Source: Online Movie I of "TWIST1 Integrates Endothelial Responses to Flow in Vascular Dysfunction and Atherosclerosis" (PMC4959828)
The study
The authors study the transcription factor TWIST in endothelial cells, the cells lining blood vessels. They use cultured cells, pig and mouse arteries, and zebrafish embryos, in which they raise or lower twist levels to test what the gene does in developing vessels.

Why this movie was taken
It belongs to the zebrafish twist1b overexpression experiment. Embryos received twist1b mRNA, or mCherry mRNA as a control, and were studied live and fixed; the related figure covers 24 to 27 hours post fertilization by confocal microscopy. The file has no caption or treatment label, so it is unsure which group this embryo belongs to; being the first of two paired movies, it may be the control. The green signal is most likely Tg(fli1:EGFP), which labels endothelial cells. One panel shows the trunk and tail vasculature, where intersegmental vessels are the structures of interest. There are 58 frames; the frame interval is not given and no clock is printed. Scale bar 70 µm.

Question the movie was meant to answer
How do intersegmental vessels and their endothelial cells behave over time, and does behaviour differ between twist1b and control embryos?

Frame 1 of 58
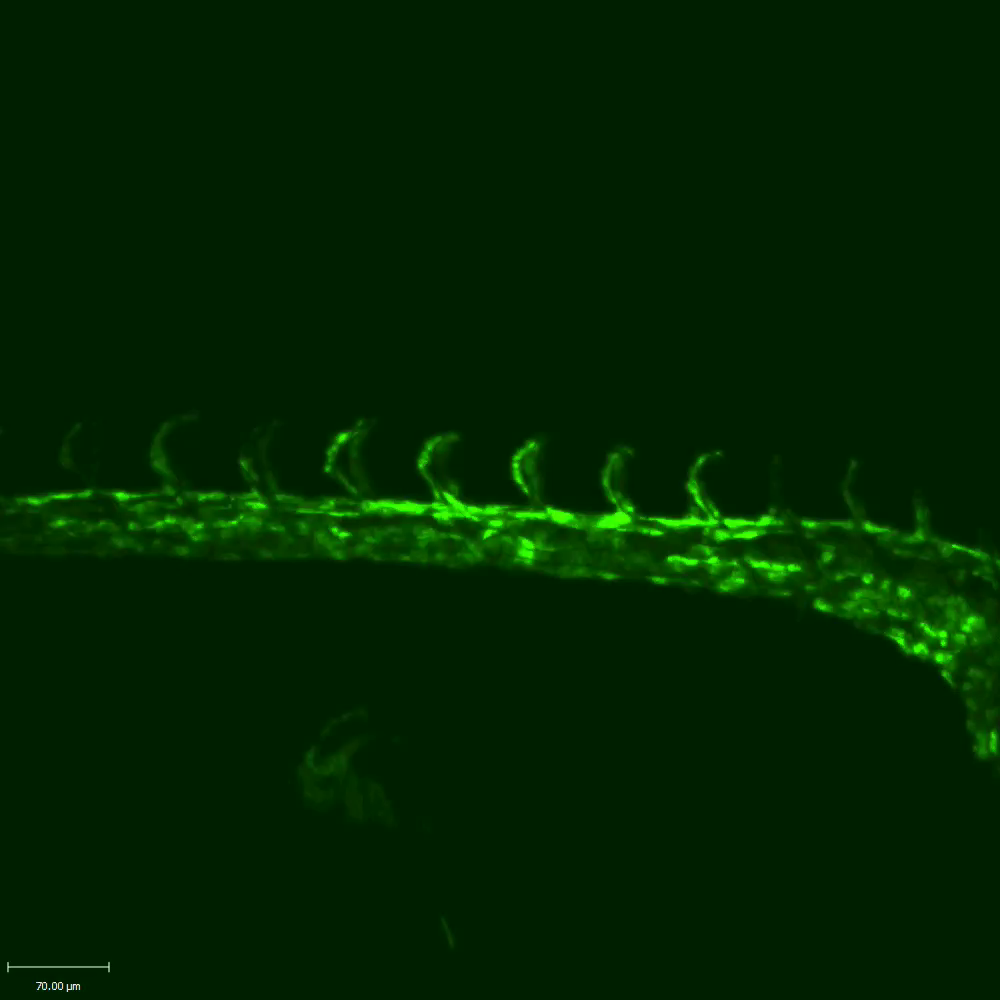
The system is the developing trunk and tail vasculature of a zebrafish embryo, its endothelial cells probably lit by fli1:EGFP. In fish of this age, the dorsal aorta runs above the posterior cardinal vein, and VEGF draws endothelial cells out of the aorta along the somite boundaries as intersegmental sprouts. A migrating tip cell leads, stalk cells follow and may divide, and Notch restrains how many cells become tips. Neighbouring tips later meet dorsally to form the dorsal longitudinal anastomotic vessel (DLAV), and lumens open. The experiment asks whether extra twist1b changes this migration or proliferation; which mRNA this embryo received is unknown.

The embryo is now in mid-sprouting. Sprouts leave the aortic roof at regular intervals, bowing along the chevron-shaped somite boundaries, and the doubled outlines at some segments are probably left and right partners. The longest reach roughly 50 to 60 µm and none has joined its neighbour, so the DLAV has not formed here. Sprouts shorten toward the presumed tail, matching the head-to-tail order of somite maturation. Ventrally, the axial vessels remain a continuous tract, while the rounded, scattered cells near the tail are probably immature caudal vein plexus, perhaps mixed with blood precursors that also express fli1.

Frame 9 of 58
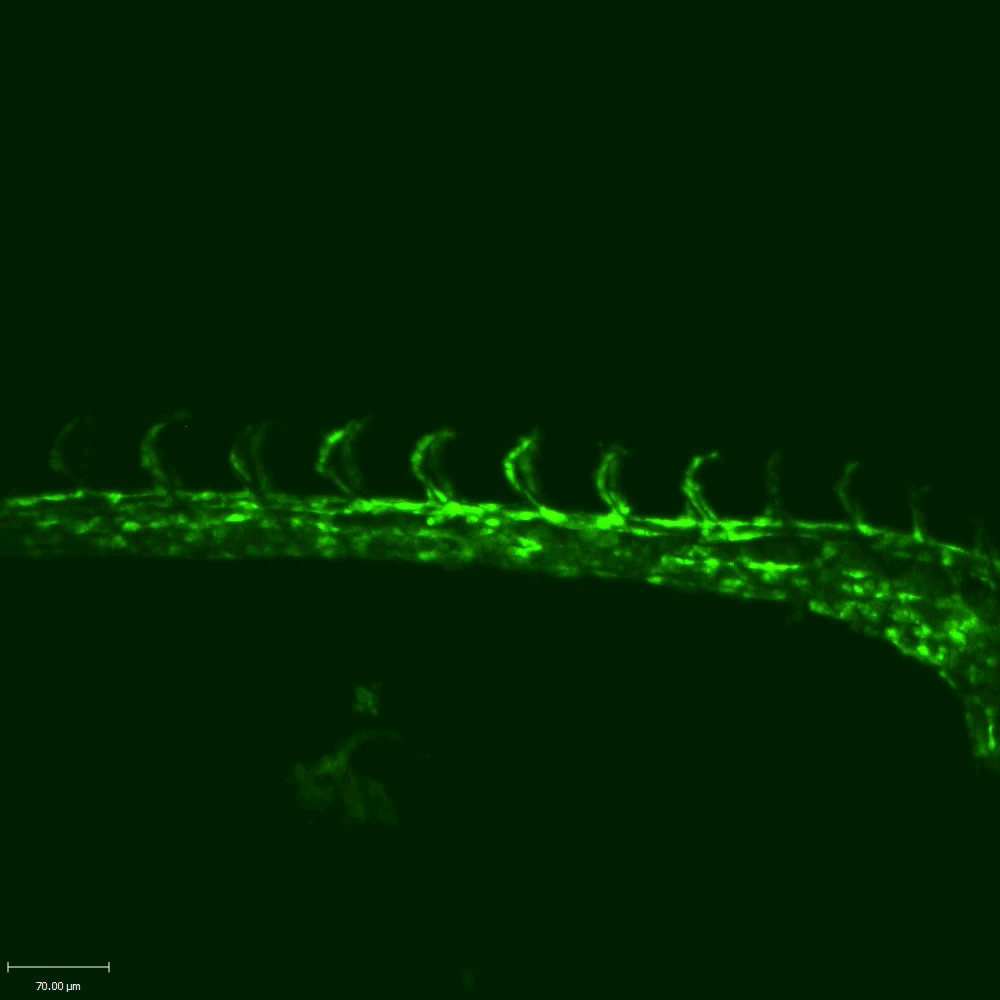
The sprouts advance only slightly over this interval, with most of the change at the caudal end. There the youngest clear sprout changes its tip from straight to hooked, with little change in height. Beyond it a short, dim profile rises by a few micrometres, probably the next sprout leaving the aorta, although a slight drift of the embryo also brings it into view. The older rostral sprouts stay near their earlier height. In other fish, tip cells often pause at the horizontal myoseptum, midway up the somite, which may explain this, but too short an interval would too.

Several mid-trunk sprouts show double profiles, supporting the left-and-right partner reading, although the opening images are too soft to say whether any partner is newly visible. The seventh sprout puts out a short spike at its tip, the first sign of a tip cell probing. No neighbours have joined and no tip-cell division can be made out.

Below the trunk, a dim elongated body compacts into a small star shape and a smaller one travels tens of micrometres away from the trunk. These could be crawling cells over the yolk, possibly early myeloid cells such as macrophages, but their identity is uncertain.

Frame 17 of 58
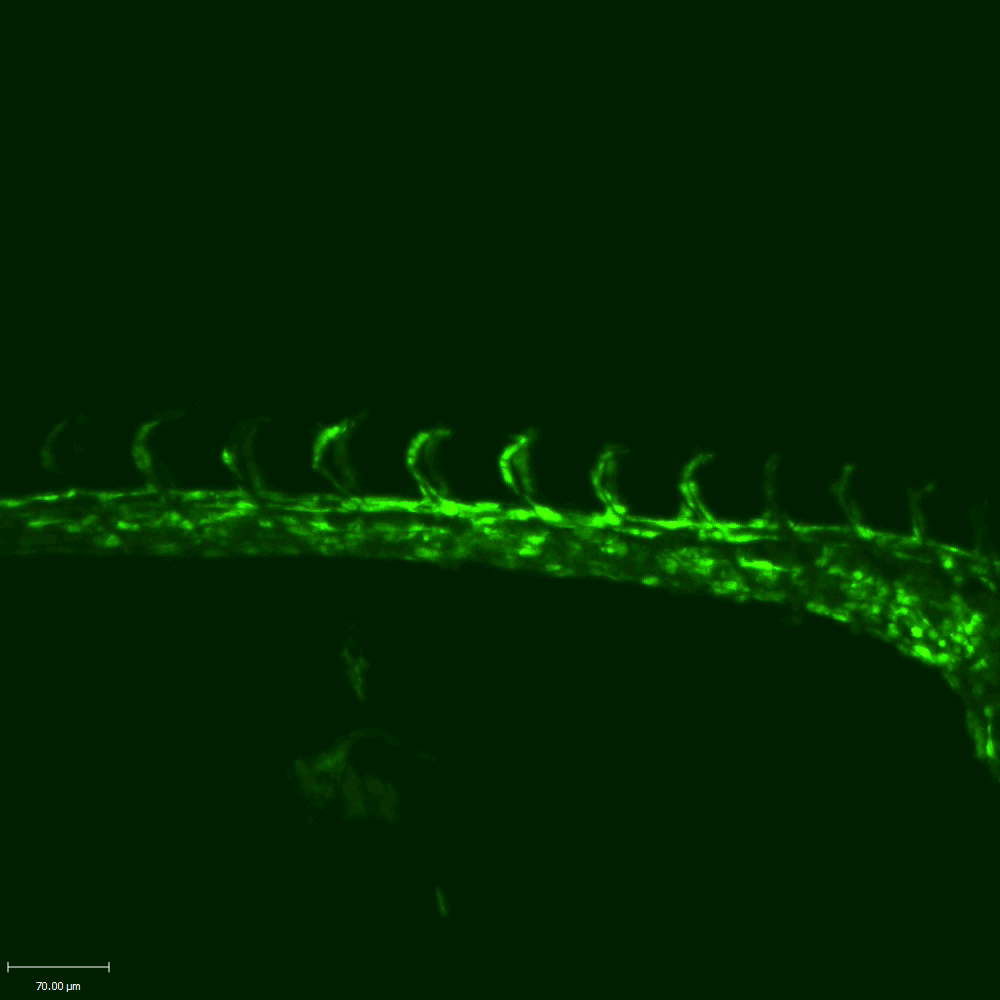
The older sprouts stay in a slow phase: their bodies hold nearly the same height and none contacts its neighbour. Change is again clearest near the tail. The youngest well-resolved sprout's hooked end now looks forked, perhaps from two filopodia or from its left-right partner coming into view. The dim sprout beyond it rises by roughly 10 µm and broadens, so early outgrowth continues caudally, although a partner appearing behind it and slight drift may contribute. The standstill of the older sprouts fits a pause at the myoseptum, but without a frame interval it cannot be told from a short observation. In one rostral sprout, signal gathers into a compact spot, possibly a cell body shifting or rounding; no division follows yet.

Near the tail, the rounded cells of the presumed venous plexus change arrangement.

The cells below the trunk now look more like migrating cells. The star-shaped one extends toward the trunk and shifts roughly 25 µm, while a slender one travels over 50 µm. That motility favours early myeloid cells. In fish with a fli1b-linked GFP, some macrophages and neutrophils on the yolk surface are GFP-positive at 24 hours [PMC12010910], so the fli1 signal alone cannot separate them.

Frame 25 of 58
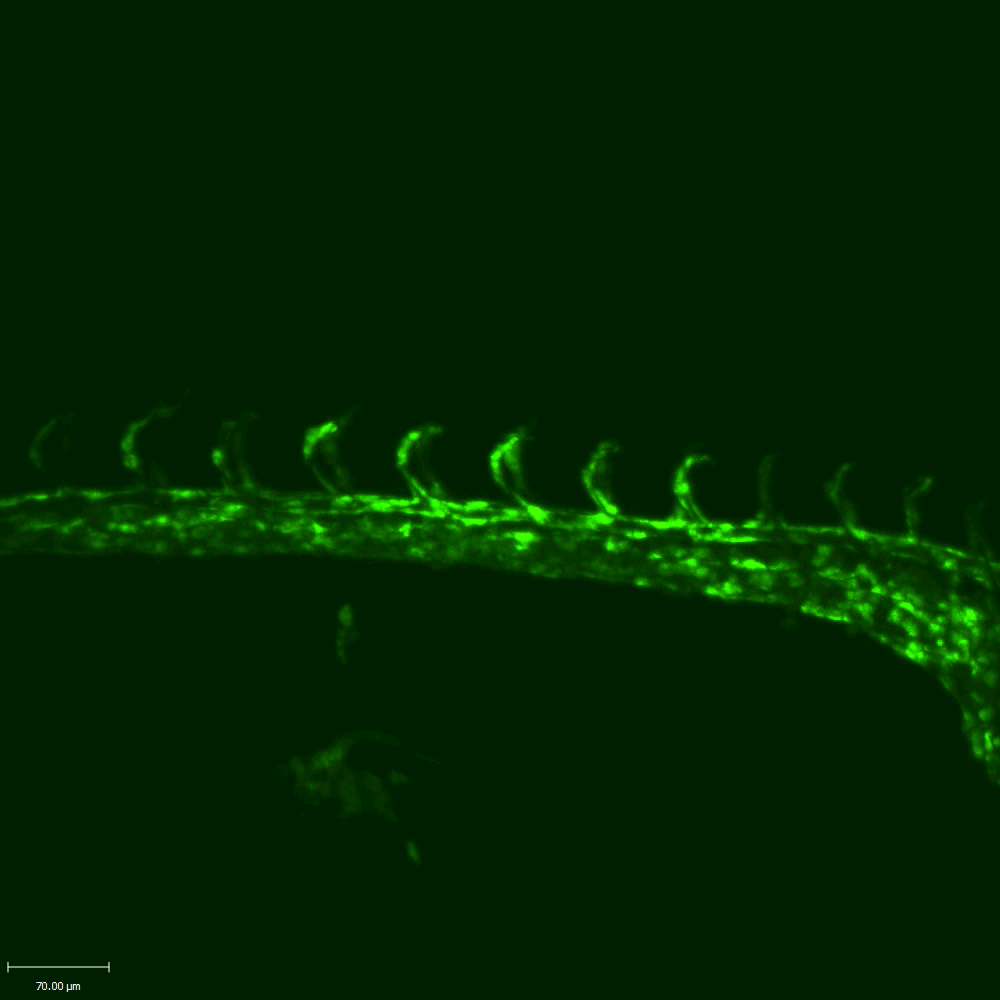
The rostral tip cells appear to be probing dorsally, while the main bodies of their sprouts barely climb. The second sprout from the head end now sends a thin process roughly 10 to 15 µm farther, bending toward the tail, probably a leading filopodium. This suggests that any pause at the myoseptum is not complete inactivity. Nearby sprouts shift together toward the head because the whole trunk moves, so that displacement is not migration.

Near the tail, the previously forked sprout has become a single, slightly taller process, so a side filopodium may have retracted, or the partner sprout has turned out of view. The compact spot in the third rostral sprout persists without dividing, and no tips have joined.

Below the trunk, the star-shaped cell alternately spreads and compacts as it moves about 25 µm dorsally, an amoeboid crawl. The slender cell covers roughly 35 to 40 µm toward the trunk, mostly late in the interval. This stop-and-go motility still favours early myeloid cells over sprouting endothelium.

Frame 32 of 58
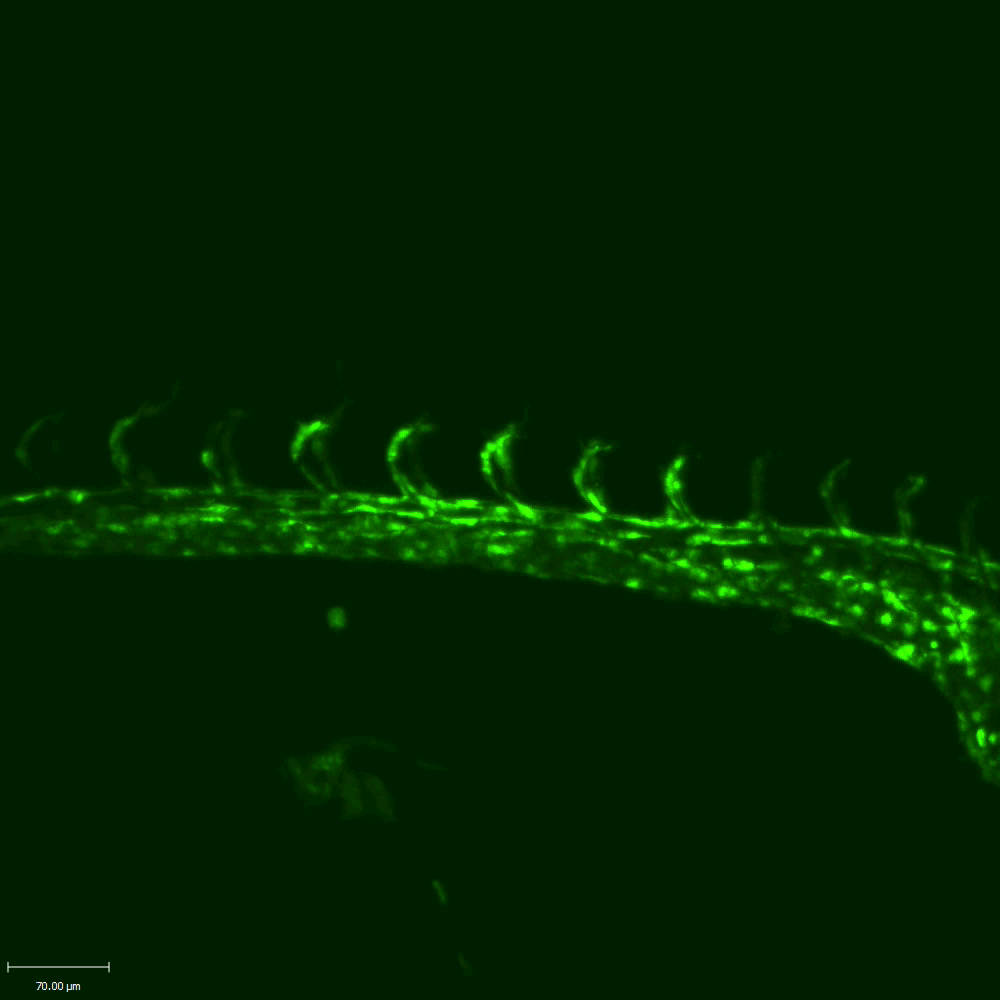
More tip cells now probe dorsally while most sprout bodies hold their height, so extension is still confined mainly to fine leading processes. Allowing for the trunk's continued headward drift, the fifth sprout raises a small spike by about 7 µm and the sixth sends up a faint process of about 8 µm, whereas the second sprout's process gains only about 4 µm. The eighth sprout loses its hooked end and stands straighter, consistent with retraction of one protrusion. Actin-driven filopodia probably sample guidance cues before the cell body commits. A dim fragment above the fourth sprout may be a distal filopodium, but its connection is unresolved. No tips join, and the compact spot in the third sprout has not divided.

Under the mid-trunk sprouts, the interior of the presumed cardinal vein develops darker gaps. This could be the start of a lumen or the departure of labelled blood precursors.

Below the trunk, the star-shaped cell withdraws its trailing process first, then rounds up and stays nearly in place. This could be a migratory pause or preparation for mitosis; no division is seen. The slender cell moves roughly 30 µm away from the trunk, mostly late, and a second slender cell enters view ahead of it.

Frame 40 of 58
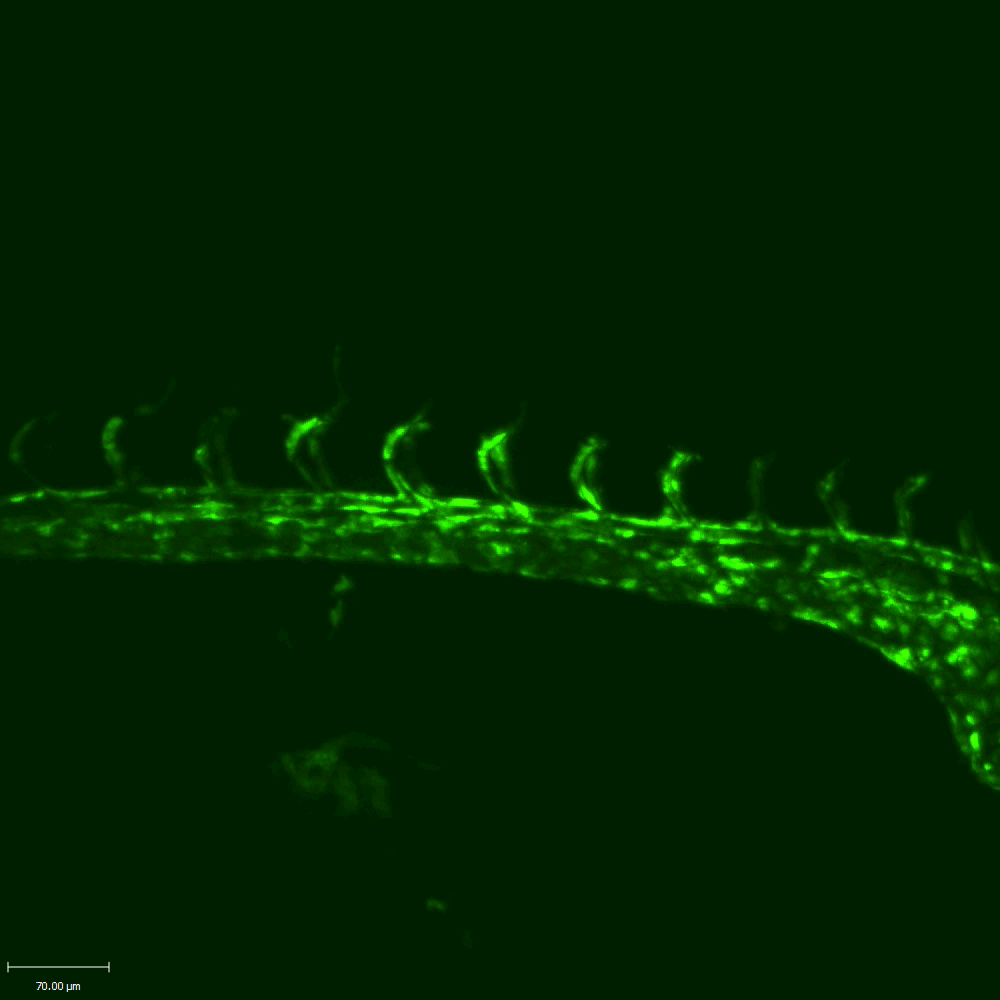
The rounded cell below the trunk completes division. It stays compact at first, then pinches into two similar bodies, which share its signal between them, elongate and move apart as the pair shifts about 15 µm toward the trunk. Its earlier rounding was therefore mitotic, and the daughters resume crawling almost at once. Early myeloid cells can proliferate, so their identity remains open, and this says nothing about endothelial division. The two slender cells farther ventrally meet, stretch into a single thread, overlap, and then part again, a transient contact between two crawling cells.

The fourth sprout now links to the distal fragment noted before, whose tip has gained roughly 10 µm, so this is probably a long tip-cell filopodium. A short spike also points headward, consistent with probing in several directions. The fifth sprout's process lengthens by about 8 µm. The eighth sprout bends tailward again, and the faint end of the caudalmost sprout shortens or leaves focus. Most sprout bodies hold their height and no tips join.

The vein's interior darkens further and the change spreads headward, while its ventral wall and the sprouts stay bright. That pattern favours a lumen opening, or labelled cells leaving it, over a general loss of signal, but flow itself cannot be seen. In the caudal plexus, strands along the vessel axis appear among rounded profiles that remain numerous, perhaps endothelial walls coming into view.

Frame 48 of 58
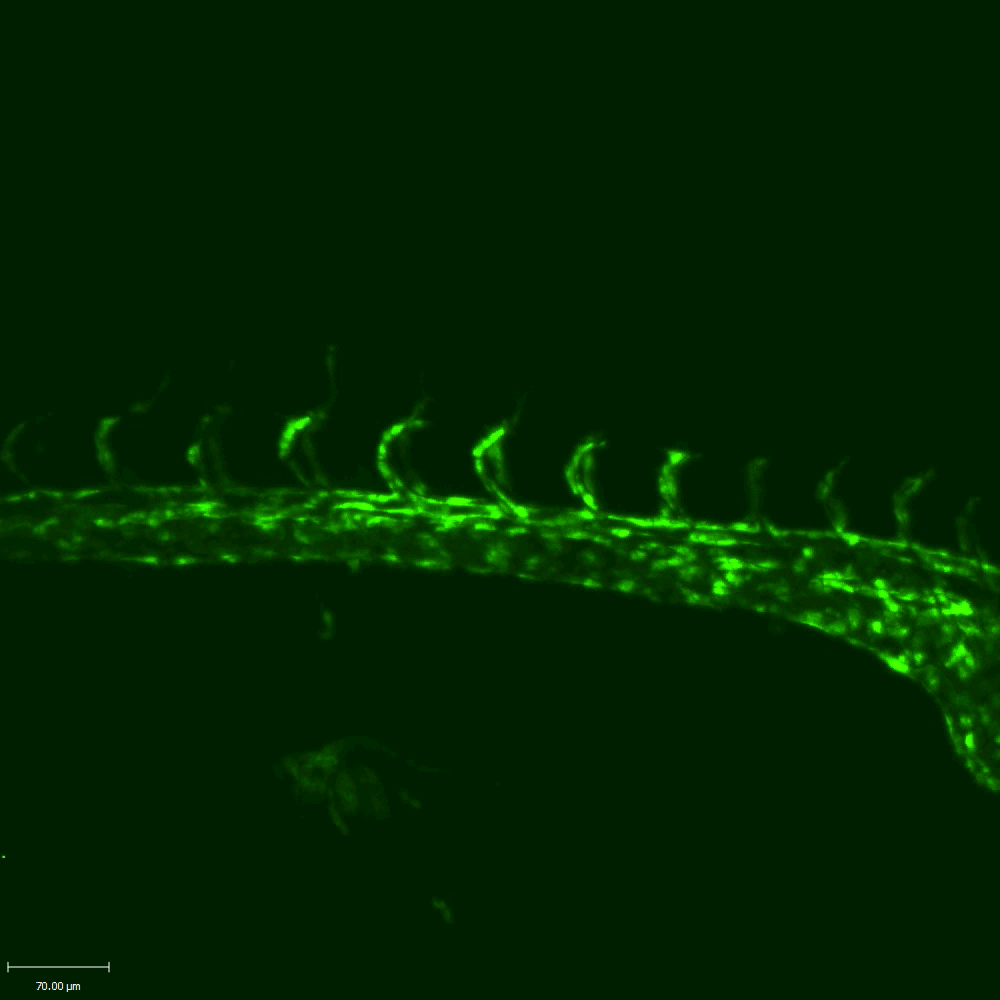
The tip cells still probe dorsally ahead of nearly stationary sprout bodies, and the new growth is clearest in the mid-trunk rather than the youngest sprouts. Allowing for the headward drift, the fifth sprout adds a very fine, faint extension that carries its tip about 18 µm farther. A dim fragment appears some 30 µm above the third sprout, perhaps another distal filopodium like the one that first showed above the fourth. The second sprout's process gains about 5 µm, the sixth's thin end begins to split, and the fourth's long filopodium holds its length. The caudalmost sprout climbs back by about 10 µm to the height it showed earlier and bends at its tip, so this is recovery of a lost or unfocused end rather than net growth. The third sprout's compact spot remains undivided, and no tips join.

The daughters of the ventral division behave independently: one reaches the trunk's ventral edge while its sister lags, widening their gap from about 20 to 40 µm. Whether the first enters the trunk or crawls along it is unresolved.

Of the two slender cells, one travels roughly 85 µm dorsally and headward to the dim patch over the yolk, while the other stays near its start. Such independent roaming still favours early myeloid cells.

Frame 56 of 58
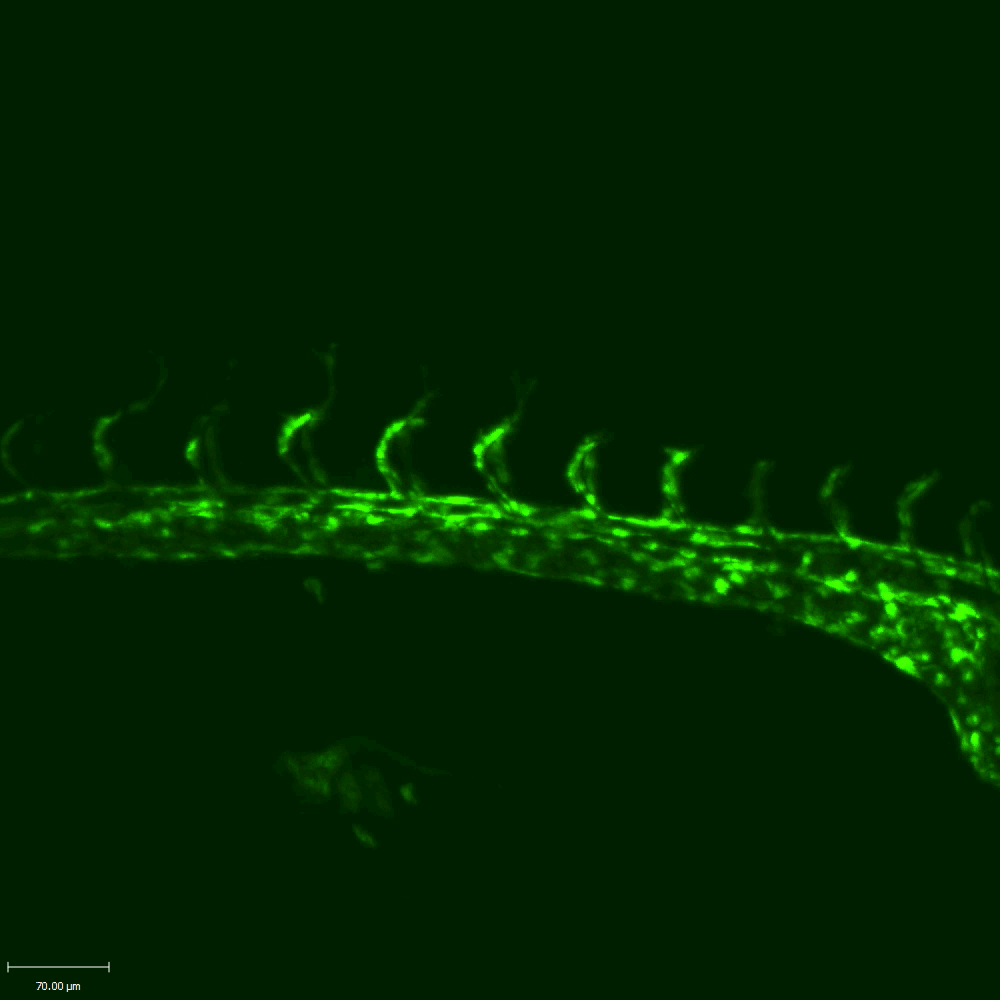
The tip cells now extend more decisively, but still through fine processes while the sprout bodies hold their height. The second sprout's process gains 10 to 15 µm and curves back headward. The sixth gains a similar length and ends in a clear fork, the fourth adds a short headward branch without climbing, and the fifth keeps its faint extension. This is probably tip-cell exploration, with filopodia branching to sample cues before one direction is stabilized. It supports active probing during any myoseptal pause. No tips join, so the DLAV has not begun here, and the third sprout's spot remains undivided.

In the caudal plexus, a flattened cell on the ventral edge compacts, and rounded profiles remain numerous among the strands, so any alignment into channels is incomplete.

The lagging daughter briefly stretches toward the trunk, then shortens and advances about 20 µm. A process projects from the trunk's ventral edge just tailward of where its sister arrived, so the sister is probably crawling along the edge rather than entering. Farther ventrally, the slender cell that had stayed near its start sets off headward, rounds up midway, resumes crawling without dividing, and covers roughly 70 µm. Here rounding was only a pause, unlike the earlier mitosis.

